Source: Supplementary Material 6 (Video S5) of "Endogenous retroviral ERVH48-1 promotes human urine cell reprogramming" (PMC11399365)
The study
The authors reprogram human urine cells from two healthy donors (P and L) into induced pluripotent stem cells (UiPSCs) using non-integrating plasmids, with or without added ERVH48-1, a protein-coding endogenous retrovirus gene. They then test the quality of the resulting lines and what they can differentiate into.

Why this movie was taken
It is part of the test of mesodermal potential. The line is UiPSC-PE (donor P, ERVH48-1 added during reprogramming), put through a cardiomyocyte differentiation protocol in a dish (CHIR, then IWP2, then maintenance medium). The text cites the movies for about day 15 of differentiation; the exact day of this file is not given. Companion movies show H1 embryonic stem cells and the UiPSC-L, -LE and -P lines. Single panel, transmitted light; no fluorescent marker is mentioned. The blue crosshair and circle are an overlay, not part of the sample. 157 frames; frame interval, duration and scale are not stated.

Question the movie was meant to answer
What do the cells in this culture do at this stage of cardiac differentiation: is there any movement, and if so, where and with what timing?

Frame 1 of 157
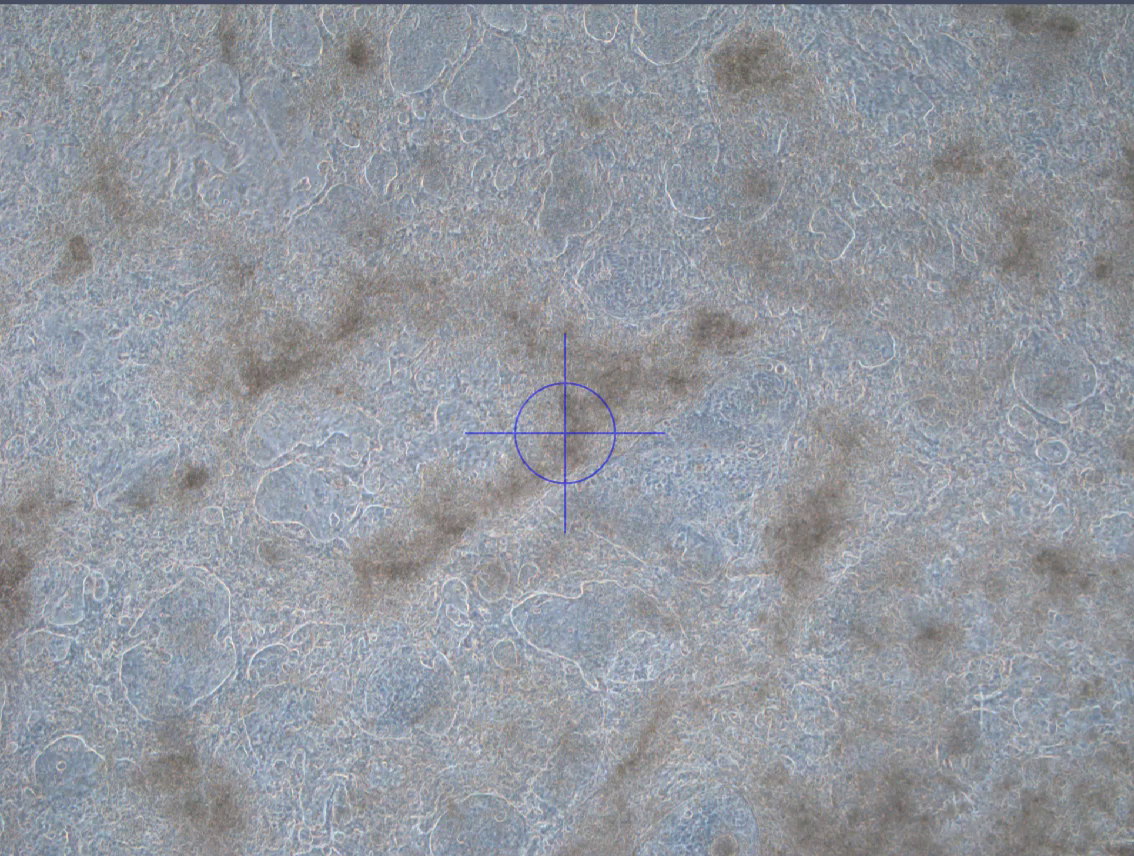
The culture is a crowded sheet of cells derived from donor P's reprogrammed urine cells and pushed toward heart muscle. In this kind of protocol, CHIR inhibits GSK3 and stabilises β-catenin, driving pluripotent cells into mesoderm; IWP2 then blocks Wnt secretion, which favours cardiac fate. Cardiomyocytes made this way typically assemble sarcomeres and fire spontaneously: each action potential admits calcium, the sarcoplasmic reticulum releases more, and myofilaments shorten. Gap junctions pass the depolarisation between neighbours, so a connected patch contracts together, tugging passive cells along.

Here the cells have grown confluent and uneven. They have piled into thick ridges and clumps that block more light, some linked into branching cords through the middle of the sheet, while thinner areas between them contain smooth, rounded patches with bright borders, possibly flat non-muscle cells or fluid-filled blisters. The cords are plausible sites of contractile muscle, but thickness alone does not identify cardiomyocytes, and without a marker or resolved striations the cell types remain open.

One frame cannot show whether anything beats. The test is whether cells shorten and relax repeatedly, whether separate regions do so in step, which would suggest electrical or mechanical coupling, and whether the whole field shifts together, which would instead suggest stage drift.

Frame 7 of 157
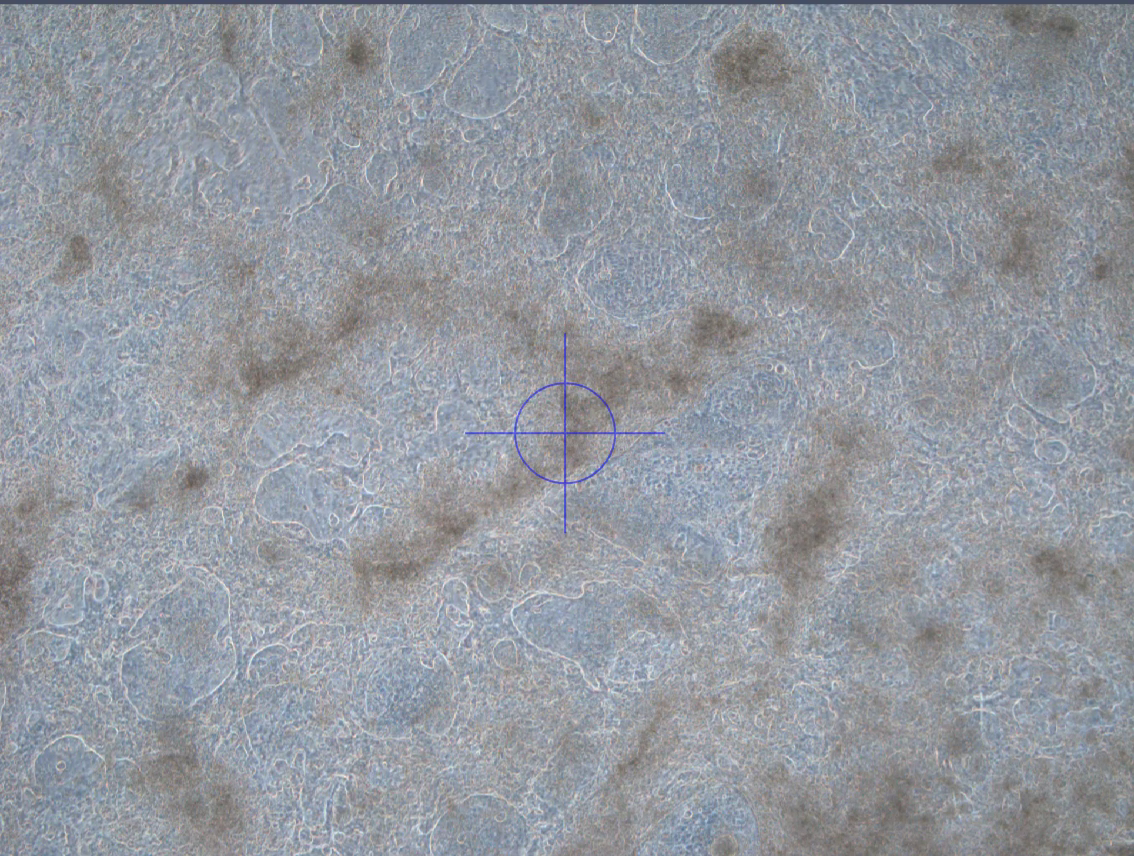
The sheet is lengthening again on both sides of the cord, as muscle does while its pumps and exchangers clear calcium and crossbridges let go. The smooth area with fine wavy borders beyond the upper arm slides away from the cord by about 2% of the lobed patch's width, and the upper arm widens as it lets go. On the other side, the dark clumps beyond the ridge re-expand and the rounded patch there drifts back toward the ridge. These shifts are very small, but neighbouring tissue moves together in smooth gradients, and the tissue between cord and ridge stays fixed, so neither stage drift nor image noise explains them.

This fits the release phase of contractions that began before the first frame, probably of heart muscle. A release alone does not yet show a beat: the same tissue must shorten again, and on a regular schedule.

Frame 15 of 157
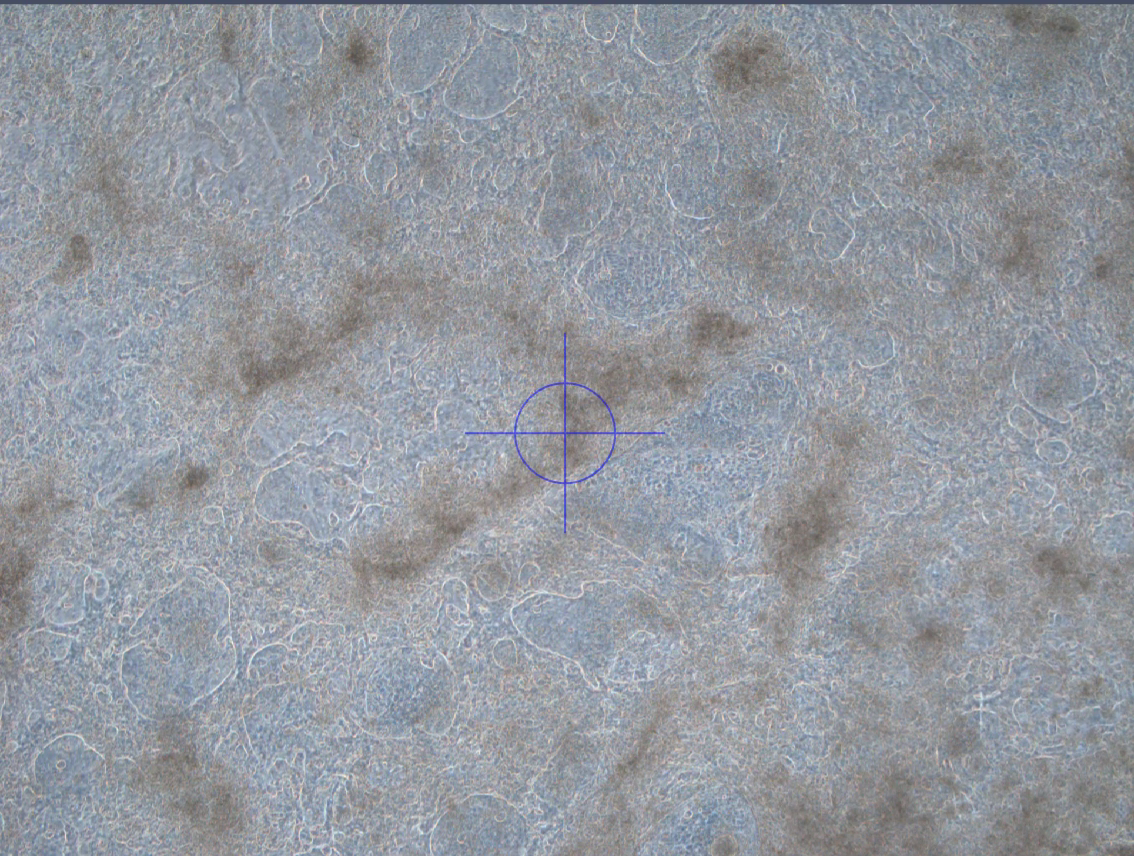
The cord side of the sheet now beats. From about frame 9, tissue on the far side of the smooth, wavy-bordered area shortens and snaps that area away from the cord within a frame or two. By frame 14 the upper arm of the cord is itself compacting, and the smooth area reverses and is drawn back toward it. This order, with passive tissue pulled first one way and then the other, is what a contraction travelling from cell to cell would produce; a focus or stage change would not move one area in both directions.

Beyond the ridge, the dark clumps start their own shortening only at about frames 14 to 15, and pull the rounded patch outward. The tissue between cord and ridge hardly moves. Heart muscle is probably present on both sides, in regions at different phases of their cycles; whether they share one pacemaker needs more beats.

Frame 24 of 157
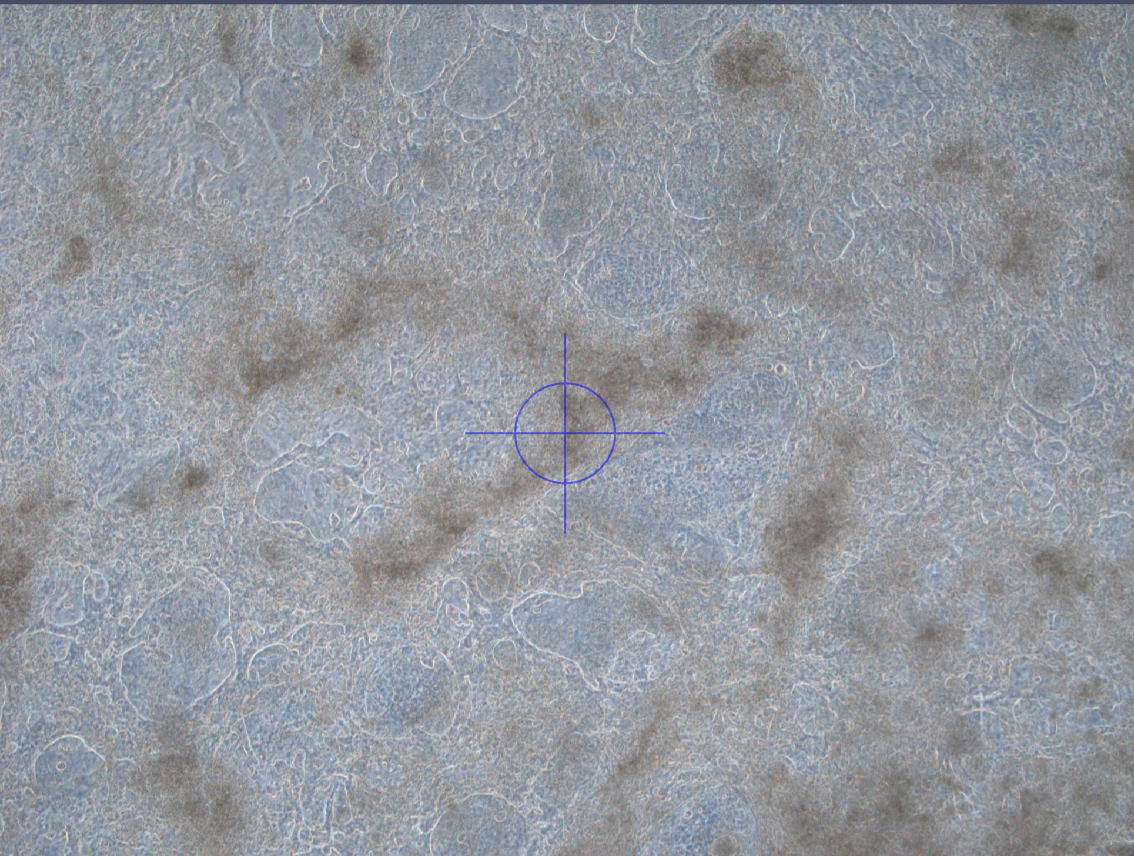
The contraction passes on along the cord. The lower arm compacts at about frame 16 and the dark clump farther along that side at about frame 17, some 7 to 8 frames after the beat began beyond the smooth area. The upper arm stays short and drags the smooth area toward itself until about frame 21, a total swing of about 3% of the lobed patch's width. The lobed patch, attached between the arms, is stretched at the same time. So the thick arms behave as the shortening tissue and the smooth patches as the compliant tissue they pull on, which makes cardiomyocytes in the arms likely, though still without a marker.

Beyond the ridge, the outer clumps hold their shortening and then let go by about frame 24. The ridge is tugged outward and then recoils, so it moves with that side and not with the cord.

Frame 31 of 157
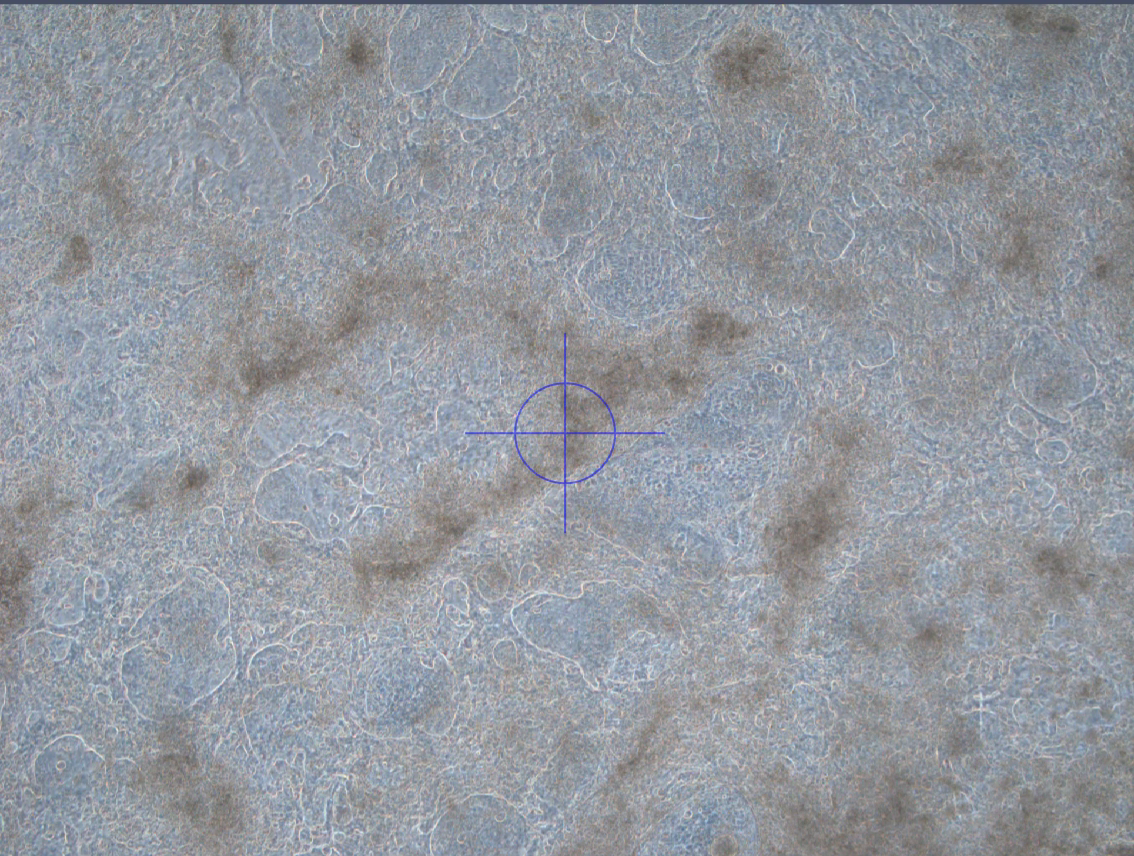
Both sides relax. The upper arm is half-way back to its long state by about frame 25, the clump at the far end of the cord side by about 27 and the lower arm by about 29. The smooth area returns to where it lay before the beat, and the stretched lobed patch narrows again. That elastic recovery shows a true cycle of shortening and release, with no lasting deformation.

Beyond the ridge, the outer clumps reach their longest state at about frames 28 to 30 and the upper ones are just starting to shorten again. The cord side meanwhile rests, so this outer tissue seems to run on a shorter cycle. Between its beats, heart muscle typically clears calcium while its membrane drifts back toward threshold; the movie shows only the mechanical pause.

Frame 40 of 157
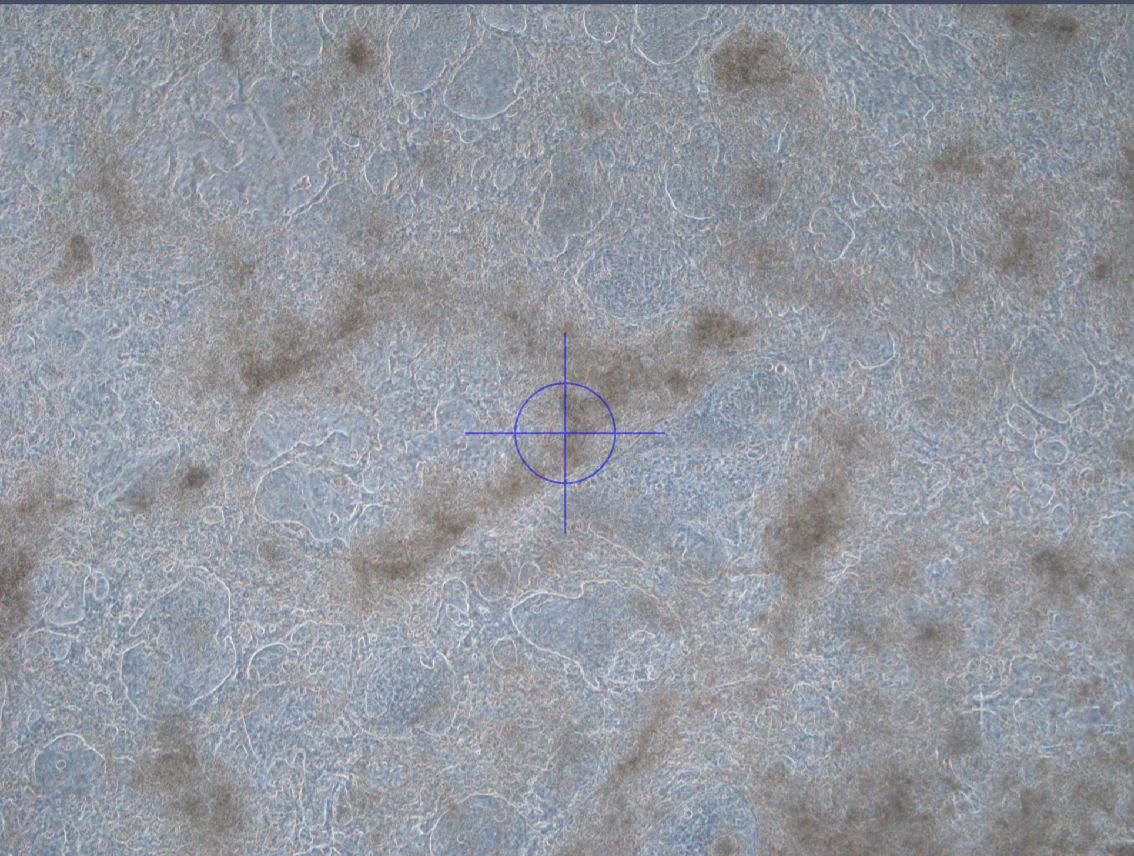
Both sides of the sheet beat again, this time almost together. The tissue beyond the smooth area shortens from about frame 32, some 23 frames after its previous beat, and snaps the smooth area away from the cord; the upper arm follows at about frame 38 and draws it back. The clumps beyond the ridge shorten at about frame 33, only some 18 frames after their last stroke. The ridge is drawn outward and widened until about frame 37, then springs back, so it is probably being stretched by the clumps and is not shortening itself.

The near-coincidence would look like one coupled beat if this stretch were seen alone. The unequal intervals argue against that: two pacemaking regions are probably running at different rates and have happened to meet here. Little movement in the tissue separating them fits poor coupling across it.

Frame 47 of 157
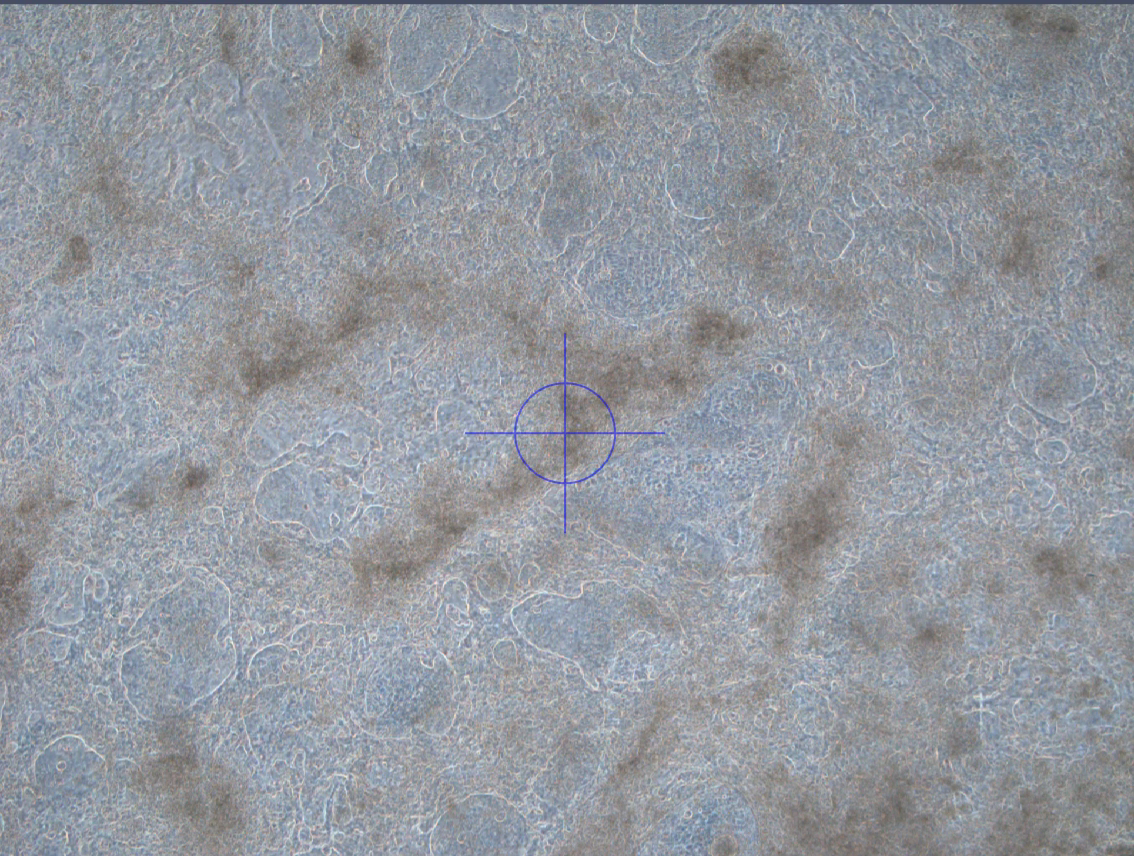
The second cord-side beat reaches the end of its path while the tissue beyond the ridge is already letting go. The lower arm and the dark clump beyond it compact at about frame 41, 8 to 9 frames after the beat began, and the upper arm stays short until about 44, holding the smooth area at its farthest point toward the cord. The repeated order, far corner then upper arm then lower arm, supports a pacemaker near the far corner and a wave that travels along the cord.

The outer clumps lengthen from about frame 41, and the ridge recoils. The rounded patch and its ring neighbour rest near their innermost position and then begin to be drawn outward again by the end. The gap between them therefore belongs to tissue that moves back and forth with each outer beat, although its abrupt sharpening is probably compression.

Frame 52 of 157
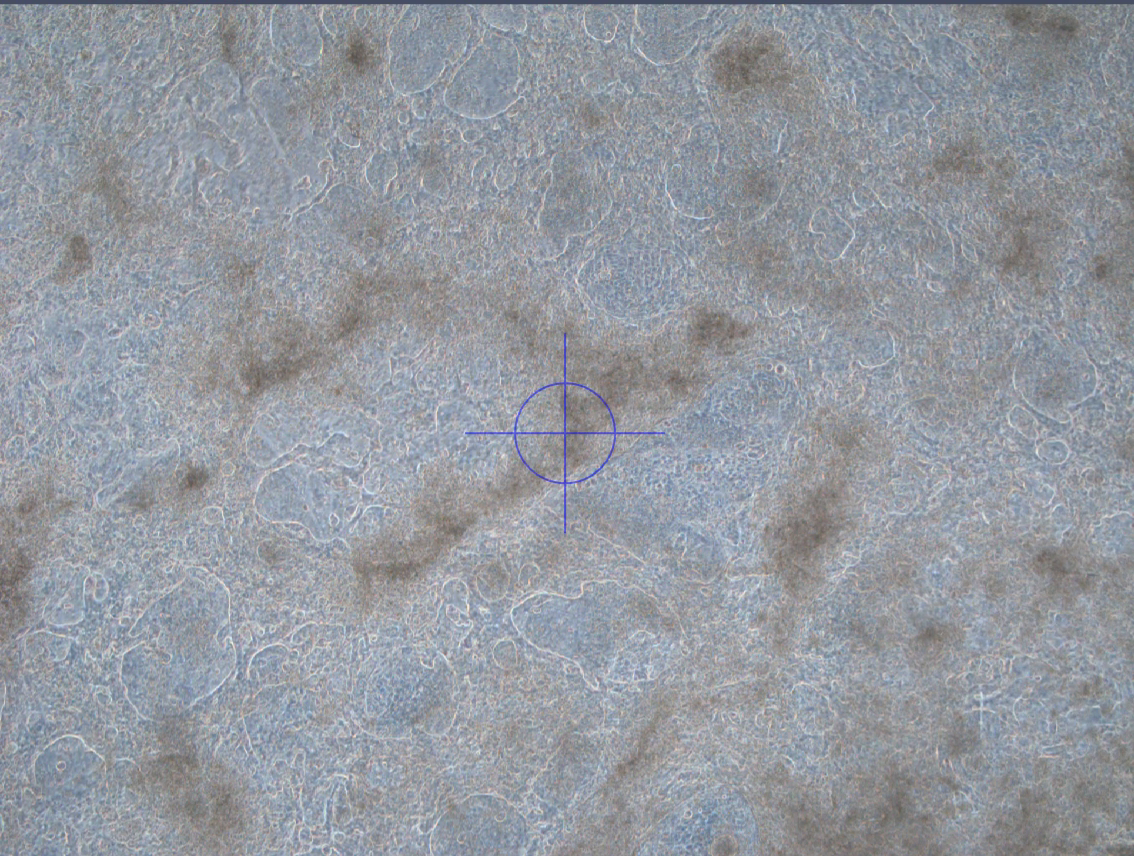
The two sides of the sheet are now moving in opposite senses. The cord side relaxes: the upper arm is half-way back by about frame 49 and the clump at its far end by about 51, and the smooth area slides back past its midpoint. Beyond the ridge, the clumps make another stroke at about frames 50 to 51, roughly 17.5 frames after the last, and pull the rounded patch and its ring neighbour outward by a little over 1% of the patch's width.

One side shortening while the other lengthens cannot be stage movement, vibration or a shared focus change. It also shows that the near-simultaneous beats seen earlier were not one excitation crossing the whole sheet. Each region probably has its own pacemaker, with the fixed tissue between cord and ridge either lacking muscle or conducting poorly.

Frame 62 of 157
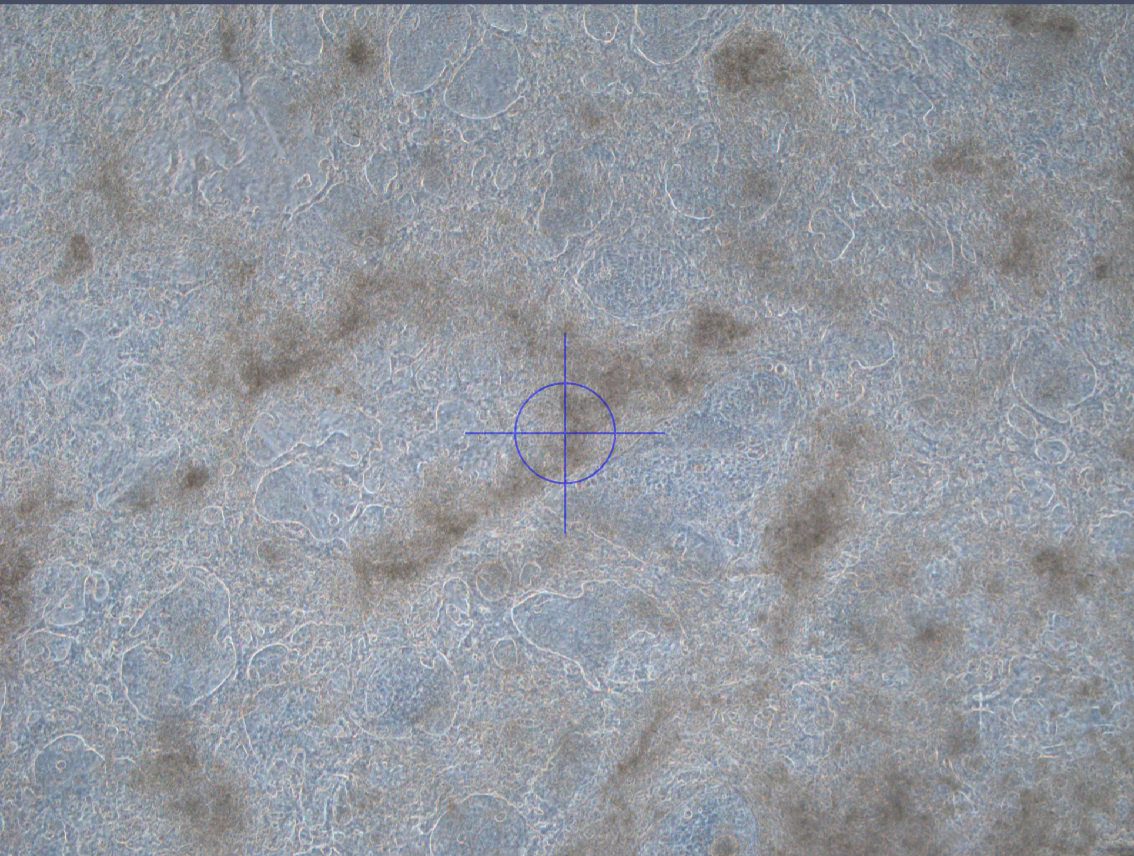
The cord side pauses and then beats again. From about frame 53 to 57 the smooth area and upper arm scarcely move, the clearest resting phase so far; at about frame 59 the tissue beyond the smooth area shortens and snaps it away from the cord. That is about 27 frames after the previous beat, against 23 before, so this pacemaker is somewhat irregular. In other work, immature cardiomyocytes depolarise spontaneously, and small changes in the slope of that drift alter the interval; why this one was long cannot be told here.

Beyond the ridge there is no such pause. The clumps finish their stroke, pull the ridge outward until about frame 55, and relax by about 59. The outer region kept its shorter cycle through the cord side's long wait, which is further evidence that the two are paced separately.

